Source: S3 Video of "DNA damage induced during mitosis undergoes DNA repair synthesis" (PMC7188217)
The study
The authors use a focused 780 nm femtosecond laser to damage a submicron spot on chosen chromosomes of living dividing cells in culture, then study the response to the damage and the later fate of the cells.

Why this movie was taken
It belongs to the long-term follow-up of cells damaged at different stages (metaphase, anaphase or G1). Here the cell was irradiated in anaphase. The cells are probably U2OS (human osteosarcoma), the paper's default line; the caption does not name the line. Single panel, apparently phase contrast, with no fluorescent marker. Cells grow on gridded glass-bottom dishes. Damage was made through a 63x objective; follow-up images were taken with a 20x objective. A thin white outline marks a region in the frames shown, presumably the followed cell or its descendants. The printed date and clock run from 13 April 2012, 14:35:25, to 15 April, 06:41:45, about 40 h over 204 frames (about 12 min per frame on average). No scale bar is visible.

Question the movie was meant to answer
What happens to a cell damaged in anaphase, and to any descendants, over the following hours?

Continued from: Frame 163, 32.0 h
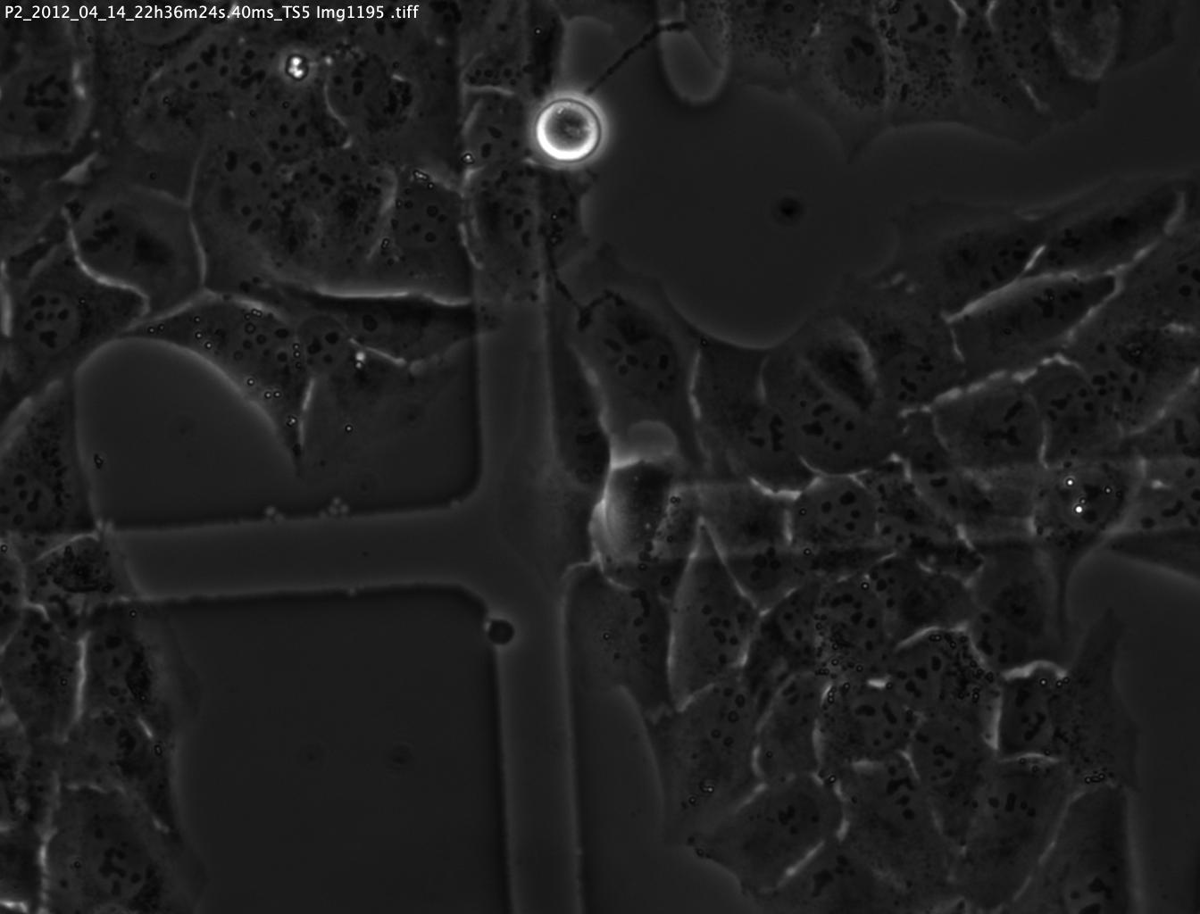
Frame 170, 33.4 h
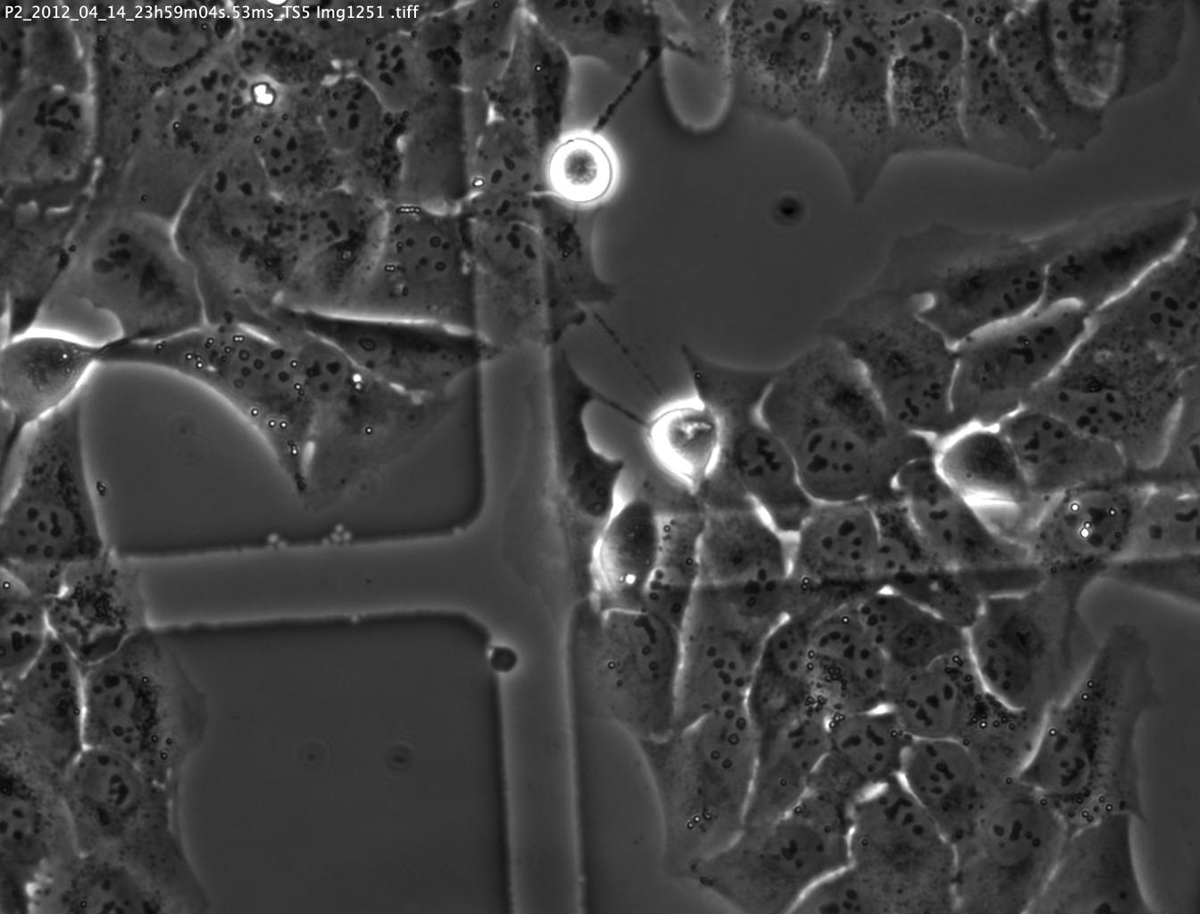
One daughter of the irradiated cell is probably entering mitosis, about 33.4 h into the record. It is flat, with dark nucleoli, until 32.4 h, peels back by 32.8 h, contracts to a thick polygon by 33.0 h and is a refractile teardrop by 33.4 h. Thin dark retraction fibres still tie it to its former footprint. Probably, rising Cdk1 activity is dismantling focal adhesions while RhoA-driven cortical actomyosin rounds the cell; in HeLa cells, Cdk1–cyclin B1 triggers kindlin degradation and leaves only small integrin adhesions in such fibres (PMC9106588). With no chromosome plate or furrow visible, apoptotic contraction remains possible.

Two outlines at 33.2 h mark this cell and the flat cell along the grid edge, the two original daughters. Its first mitosis therefore comes about 33 h after the damage, late for a roughly one-day cycle, which would fit a checkpoint delay or slow ordinary cycling.

The thick cell between them keeps its contracted shape and gains a small bright spot by 32.8 h. The upper neighbour stays spherical, with a transient central bar that may be a metaphase plate.

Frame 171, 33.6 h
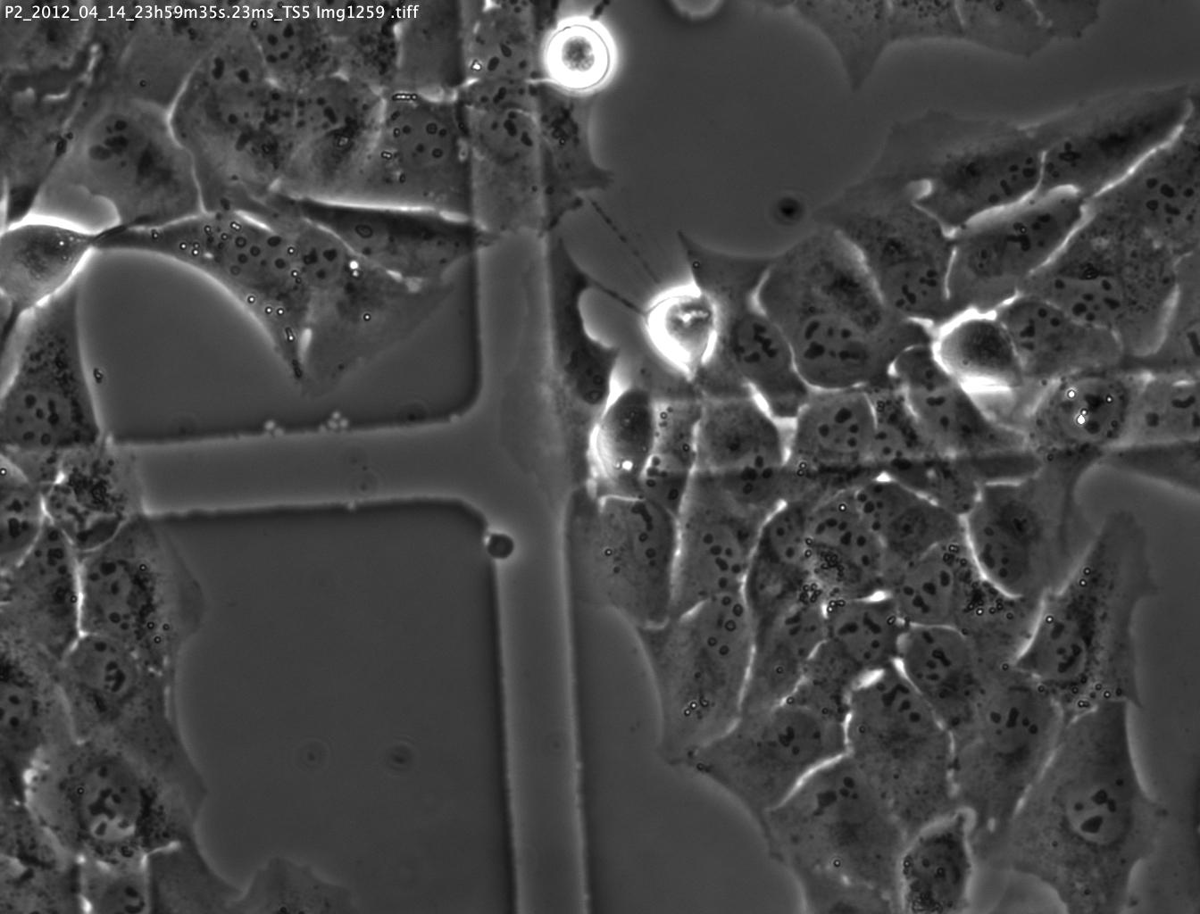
The marked descendant is still rounding or already rounded, with no visible change of state. The printed clock advances only about 31 s, and the whole field has shifted, so cells newly in view along the lower edge have not migrated in.

The cell keeps its refractile teardrop shape, and the same thin retraction fibres tie it to its old footprint, so its residual adhesions are holding while cortical tension probably keeps the body contracted. Blebs in other cells typically swell within tens of seconds, so its unchanged outline argues weakly against vigorous apoptotic blebbing at this moment. It does not establish mitosis: the irregular bright structure inside cannot be identified as chromosomes, and no furrow is visible.

The marked flat cell along the grid edge also stays spread. The upper neighbour remains a smooth sphere with a granular centre and no clear plate, consistent with continued mitotic rounding but leaving its stage unresolved.

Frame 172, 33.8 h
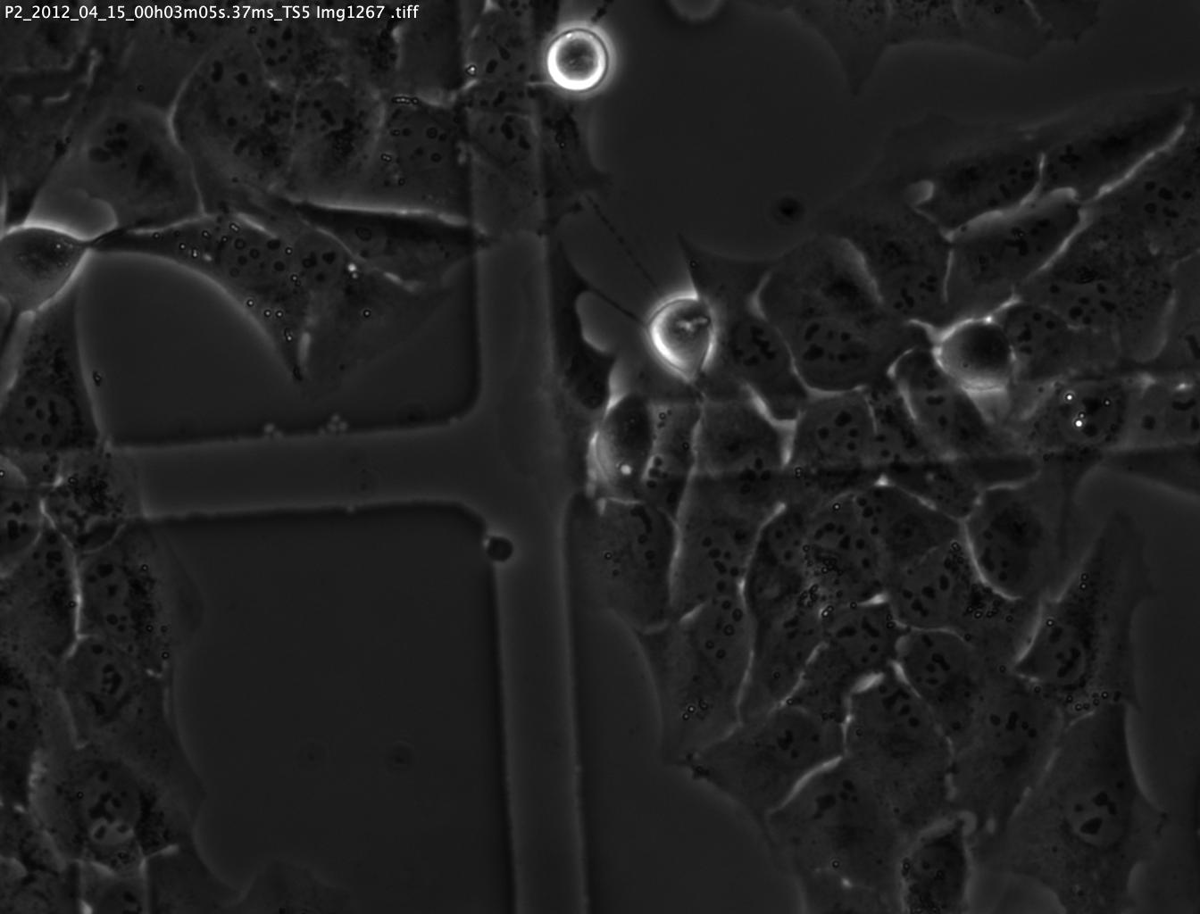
The marked descendant remains contracted and tethered, with no clear change of stage over about 3.5 min on the printed clock. Its teardrop may be very slightly rounder, but the drop in illumination trims the halo and could account for that. The same retraction fibres still run to its old footprint and its lower tip stays anchored, so residual adhesions are probably holding a body kept under cortical actomyosin tension.

The lower exposure shows that the irregular refractile structure inside is persistent rather than glare. It could be material around the chromosomes or a fold in the cell surface, but it is not a recognisable metaphase plate. The absence of blebbing or fragmentation across both intervals further weakens, without excluding, apoptosis. With no furrow, the cell could still be in early mitosis, where spindle assembly commonly takes tens of minutes.

The upper neighbour stays spherical and the thick cell below keeps its shape, so neither resolves its fate.

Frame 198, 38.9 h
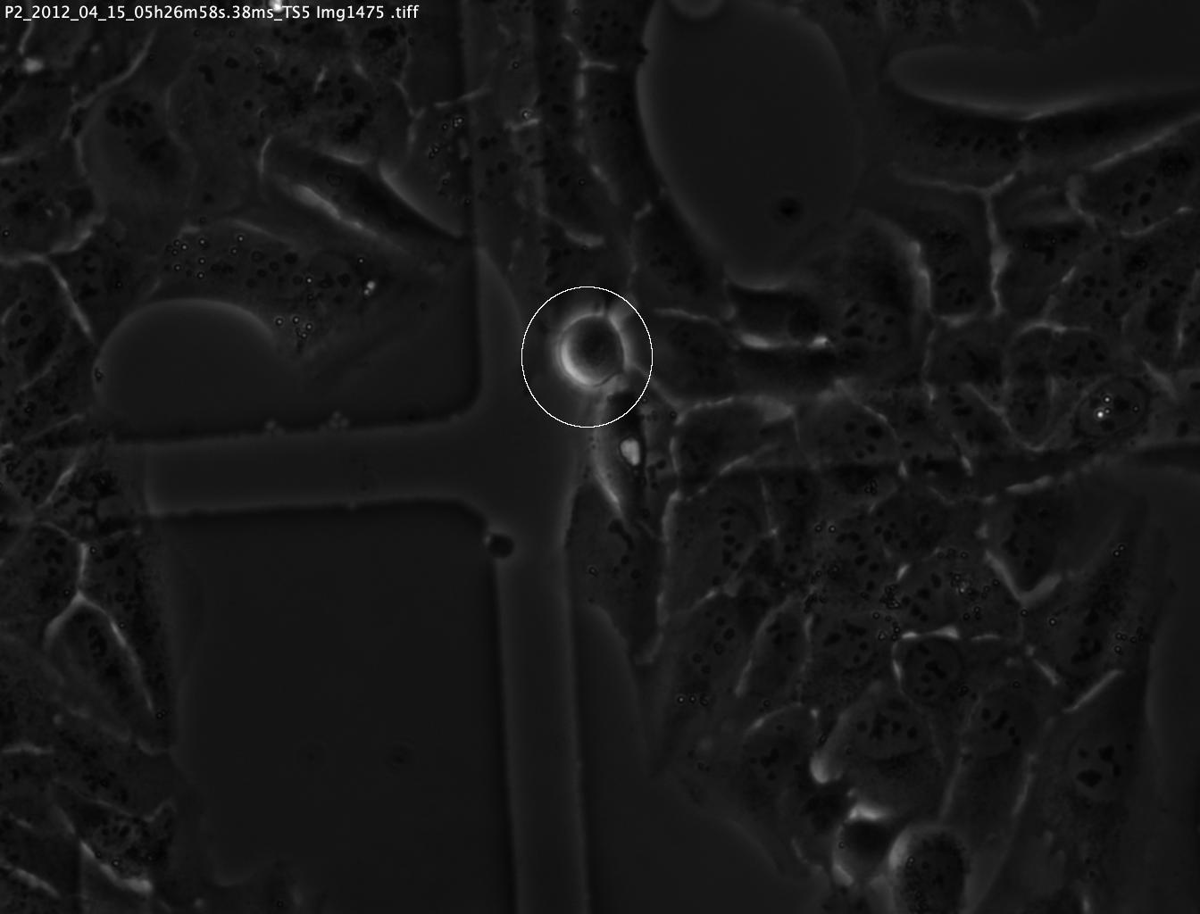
Both daughters of the irradiated cell have now entered mitosis, about 5 h apart. The tethered teardrop is a pinched, two-lobed body with a blebbing surface at 34.2 h, about an hour after it began to peel back, so it completes cleavage furrowing and is not dying. The lobes darken and flatten over the next 30–40 min; the upper one spreads back along a surviving retraction fibre. In other cells these fibres guide daughters into their mother's footprint (PMC7614879). By 35.2 h two elongated cells meet along a bright seam, and nucleoli later appear in both, so furrow regression is unlikely.

The second daughter, flat beside the grid, begins to pull in its outer edge at 38.3 h, contracts at 38.5 h with short retraction fibres, and is the outlined smooth sphere by 38.7–38.9 h. Neither daughter therefore arrested permanently. Unequal inherited damage could delay one in G1 or G2, but ordinary cell-to-cell variation could too.

The thick neighbour between them carries a phase-bright inclusion that widens nearly threefold until about 36.5 h, probably a vacuole or engulfed material; the cell then elongates without dividing. The upper sphere, rounded for over 3 h, shows an intermittent central bar and then becomes two-lobed at 35.0 h and flattens. A neighbour on the island side rounds by 36.3 h, shows a plate-like bar at 36.7–36.9 h, and pinches by 37.3 h.

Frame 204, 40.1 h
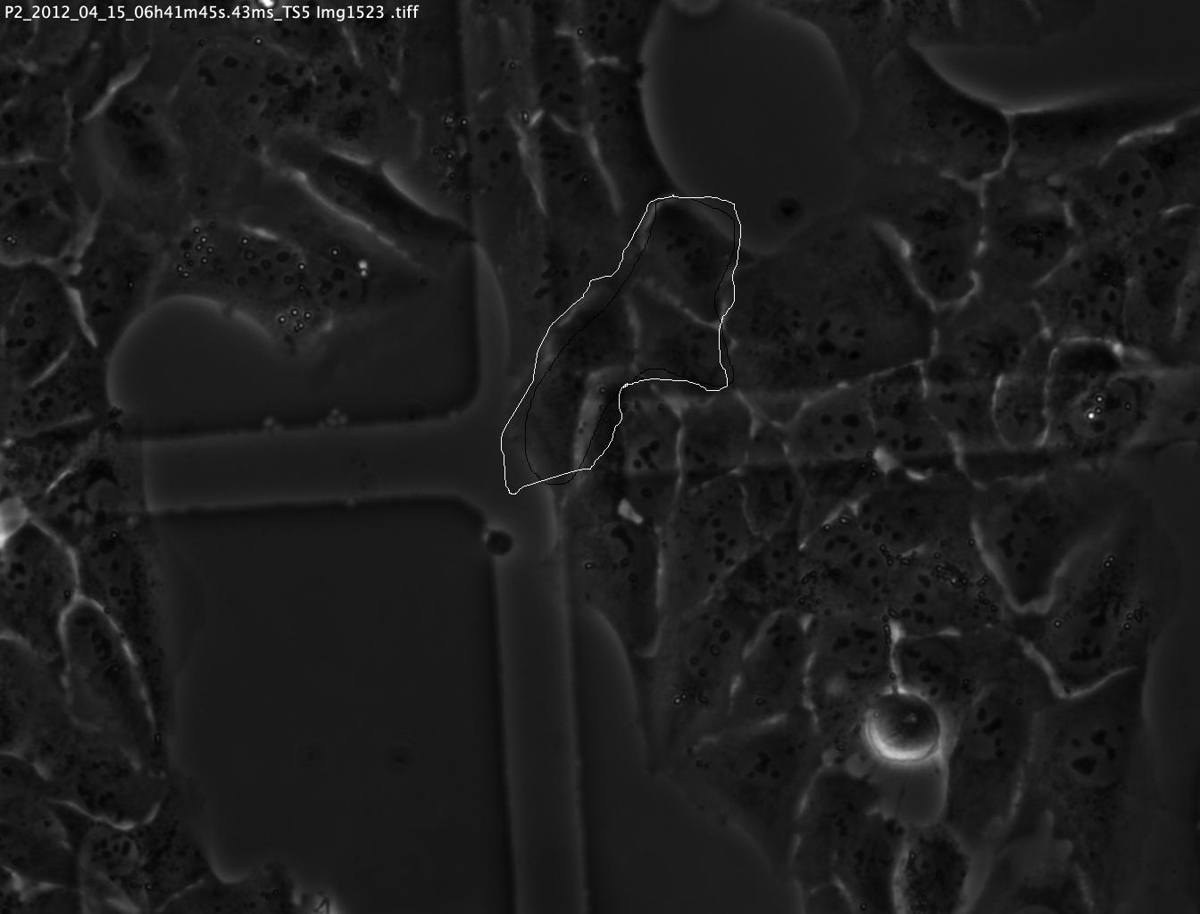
The second daughter of the irradiated cell divides, so both have now passed through another mitosis, about 34 h and 39 h into the record. Its smooth sphere becomes a pinched, two-lobed body within about 12 min, with an uneven refractile surface that fits the cortical blebbing common in cytokinesis. The lobes then darken and flatten over the next 25–40 min, probably as falling Cdk1 activity lets adhesions re-form. This respreading argues strongly against death. From first retraction to furrow takes roughly 40–50 min, so this mitosis is not visibly prolonged.

The final outline encloses four flat, attached cells divided by seams: the two products of the earlier division toward the open glass, and the two new ones along the grid edge. These are the grandchildren, although abscission of the newest pair cannot be confirmed. Anaphase damage therefore did not impose permanent arrest or visible death here. The late, unequal divisions remain compatible with checkpoint delay, but repair and genome integrity are unseen.

The thick neighbour is now a flat, elongated cell with its bright inclusion. In the lower island, a flat cell with nucleoli retracts from 39.7 h into a sphere by 40.1 h, probably entering mitosis.

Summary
Anaphase damage comes too late to stop segregation, so the breaks pass to one or both daughters, where G1 and G2 checkpoints can respond. Phase contrast shows the cells' behaviour here, but not their repair. At the start, two thick daughters sit side by side. By about 1.7 h on the printed clock they have largely flattened, with nucleolus-like bodies suggesting rebuilt nuclei; adhesion and actin protrusion probably drive this spreading. They stay an attached, flat pair until about 21 h, when a neighbour just below them rounds. It divides at 22.3 h, and its products and the neighbour above separate the sisters. Both stay undivided in interphase until 32.4 h. The first then peels back, is pinched in two at 34.2 h (33.9 h by the printed clock), and its lobes respread as two cells. The second pulls in from 38.3 h, is a sphere by 38.7 h, pinches at 39.1 h and flattens by 40.1 h. Undamaged neighbours round, divide and respread throughout, progressively filling bare glass.

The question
The movie largely answers it. The anaphase-damaged cell completes division far enough for both daughters to spread and survive, and each daughter later divides once, at about 34 h and 39 h, with a captured furrow and respreading in both cases. The final outline encloses four flat cells, the grandchildren. Neither visible death, permanent arrest nor furrow regression occurs in the marked cells; in another movie of the study, an anaphase-damaged cell undergoes furrow regression, so this outcome is not the only one. Identity rests on near-continuous position and on the authors' outlines, which return at 13.0, 18.2–20.9, 22.3–22.7, 25.9–26.5, 27.5–28.1, 31.2 and 33.2 h. Repair, checkpoint activity, chromosome loss, abscission of the last pair and any undamaged-control cycle time remain unmeasured.

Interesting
First, the sisters divide about 5 h apart, after interphases of some 33 and 38 h. Unequal inherited damage could delay one in G1 or G2, but ordinary variation could explain it. In another movie of the study, the marked daughters of a metaphase-damaged cell also divide late, about 36 and 40 h after recording begins, so late, staggered division is not unique to this cell. Confidence in the timing is high, in the cause low. Track FUCCI and 53BP1 reporters in irradiated and sham-irradiated sisters.

Second, the neighbour above the marked cells stays spherical from about 31.5 h until it becomes two-lobed at 35.0 h, over 3 h, with a plate-like bar appearing intermittently. The marked daughters and a nearby neighbour take about an hour or less from rounding to furrow. Spindle checkpoint delay from unattached chromosomes is possible, as are light stress or confinement. The long rounding is certain; its cause is a guess. Image H2B and a cyclin B reporter, with and without Mps1 inhibition.

Third, the neighbour that slid between the sisters contracts from about 28.2 h and from 32.8 h holds a phase-bright inclusion that widens nearly threefold by 36.5 h, yet it later elongates and survives without dividing. This could be a vacuole, macropinosome or engulfed neighbour. Confidence in its nature is low. Membrane, LAMP1 and nuclear labels would distinguish these, and ROCK inhibition would test entosis.

